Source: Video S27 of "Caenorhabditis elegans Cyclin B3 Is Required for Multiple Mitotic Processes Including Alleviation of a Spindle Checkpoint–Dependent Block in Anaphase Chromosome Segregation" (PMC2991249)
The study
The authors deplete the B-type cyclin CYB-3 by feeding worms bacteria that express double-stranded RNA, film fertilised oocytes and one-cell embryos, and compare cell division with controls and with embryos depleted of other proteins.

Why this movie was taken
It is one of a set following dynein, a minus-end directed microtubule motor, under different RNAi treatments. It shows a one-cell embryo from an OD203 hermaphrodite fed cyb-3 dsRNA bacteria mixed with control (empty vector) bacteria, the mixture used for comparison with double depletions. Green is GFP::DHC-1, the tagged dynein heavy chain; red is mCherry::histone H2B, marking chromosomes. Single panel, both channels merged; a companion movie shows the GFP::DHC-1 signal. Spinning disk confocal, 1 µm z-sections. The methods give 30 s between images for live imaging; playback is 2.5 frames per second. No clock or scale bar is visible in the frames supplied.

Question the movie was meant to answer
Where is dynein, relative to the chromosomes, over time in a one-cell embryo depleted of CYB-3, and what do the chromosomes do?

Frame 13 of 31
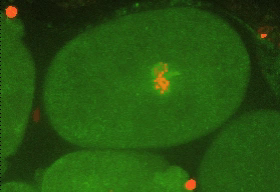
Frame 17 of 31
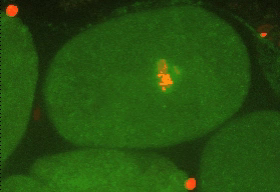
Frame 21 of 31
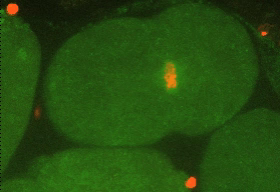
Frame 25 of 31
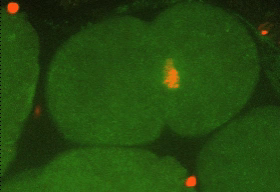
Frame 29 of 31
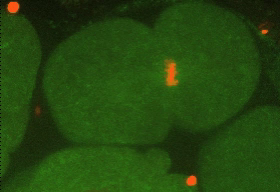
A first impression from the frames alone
Dynein loads within about 30 s and then stays on the chromosomes for ten minutes. Seen: dynein barely outlines the chromosomes at frame 10, is strong at frame 11, and is still enriched on the plate at frame 31, although the halo fades. My earlier notes put it at about 1.5-1.7 times the cytoplasm throughout. Known: kinetochore dynein normally falls as attachments mature. Inference: the motor is recruited but its release or cargo removal fails. Retention could also just mark a long metaphase.

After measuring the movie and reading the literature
Dynein stays on chromosomes stalled at metaphase
In one worm embryo lacking cyclin B3, the motor protein dynein loads onto the chromosomes about a minute after the nuclear envelope opens and stays there to the end of the film, as the authors already reported and pictured.

First the limits. This is one embryo. The test that would separate the explanations, dynein in an embryo arrested by APC/C loss with CYB-3 intact, is not in the paper and I found none elsewhere. Dynein turnover was not measured.

When the nuclear envelope of a worm zygote breaks down, dynein is recruited to kinetochores and is normally gone by anaphase. In this cyclin B3-depleted embryo the chromosomes stall on a plate, and the first reader noticed dynein loading abruptly and staying.

That is what the pixels show. Red distorts green in the merged movie, so I used the GFP-only companion of the same embryo. Chromosomal dynein rises from 0.90 of nearby cytoplasm at frame 9 to 1.60 at frame 12 and is still about 1.5 at frames 27-31. The same mask placed at random inside the embryo never exceeded 1.11. Loading takes 30-60 s. At the published 30 s interval retention lasts ten minutes, with the plate excess down 13% and the flanking signal down about 40%.

Why it stays is not shown. The control embryo loses its signal at anaphase, which cannot separate failed release from a long metaphase. In the one embryo lacking both CYB-3 and the checkpoint protein MDF-1, dynein loads and reaches background in the last frame before anaphase; the published GFP panel is likewise blank with an intact plate. This suggests CYB-3 is not strictly needed for dynein to leave. But the frame before that is still above background, and the earlier fall is within the error of the merged channel. I therefore hold at only about 50% that an active checkpoint, or the pre-anaphase state, keeps dynein there. The authors prefer the reverse, that weakened dynein fails to strip checkpoint proteins. Removing the dynein inhibitor DYLT-1 rescues the delay in dilute depletion, and a kinesin reaches the spindle where dynein does not. Abnormal attachments that keep recruiting dynein remain possible: Spindly and ROD normally fall as load-bearing attachments form.

The finding is already in the source. Figure 5's title states the accumulation, panel C follows it to 8:00, the text cites these videos and the loss in the double depletion, and dynactin is called 'sequestered at chromosomes'. The first reader's inference, failed release or cargo removal, is the paper's conclusion. What I add is a bleach-corrected curve from one embryo. The result is real and ordinary for this paper.

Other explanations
(1) Authors' model: CYB-3 promotes dynein activity, so dynein and SAC proteins do not move off kinetochores and the checkpoint stays on. For: removing dynein inhibitor DYLT-1 rescues dilute cyb-3 timing (Fig 6B, n=6 and 7) and twisted plates (5/5 to 0/3); BMK-1 reaches spindle microtubules while dynein does not (Fig S7; text). Against: dynein does leave the plate in the double depletion, though without visible pole signal. Probability 0.3, a direct test of release being absent. (2) Abnormal attachments keep recruiting dynein adapters. For: kinetochores are twisted, about 70% of embryos are fully aligned against 100% (Fig 3B), and Spindly and ROD normally fall as load-bearing attachments form. Against: authors argue attachments reach a steady state. Probability 0.2 as main cause; may contribute to either. (3) Bleed-through, bleaching or display scaling: excluded by GFP-only movie, ratio and null, under 0.03. These causes overlap and the movie cannot separate them.

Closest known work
Nearest: PMC2991249 (source; opened), same observation, same videos, same inference; what is left as new is only the bleach-corrected intensity curve. PMC5818066 (opened): worm zygote, ROD-1 and GFP::SPDL-1 rise for 0-70 s after NEBD and drop to about 30% of peak by anaphase onset, staying elevated in nud-2 mutants; same loading time, but adapters and another perturbation. PMC3411242 (opened, passages): repeats the source conclusion and studies CYB-3 dose; no dynein imaging in passages read. PMC7660922 (opened, passages): fly Cyclin B3 activates the APC/C and says the worm mechanism is undetermined. PMC6303103 (abstract only): BUB-1 recruits RZZ and dynein in worm embryos.

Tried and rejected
Merged-channel green alone: distorted by red. First random-mask null: masks could cross the embryo edge, SD 0.10-0.15; replaced by an inside-embryo null. 60 s clock suggested by Fig 5C: not favoured, Methods and S29 agree on 30 s. My first-draft claim that dynein in S29 clearly declines over frames 21-24: narrowed, since that fall is within merge error and frame 24 is still above the null. smc-4 mask picked up objects outside the embryo, not used. Control plate numbers (peak 1.13) are merged and understated; its red-free ring peaks at 1.185 and returns to null by anaphase frame 18.

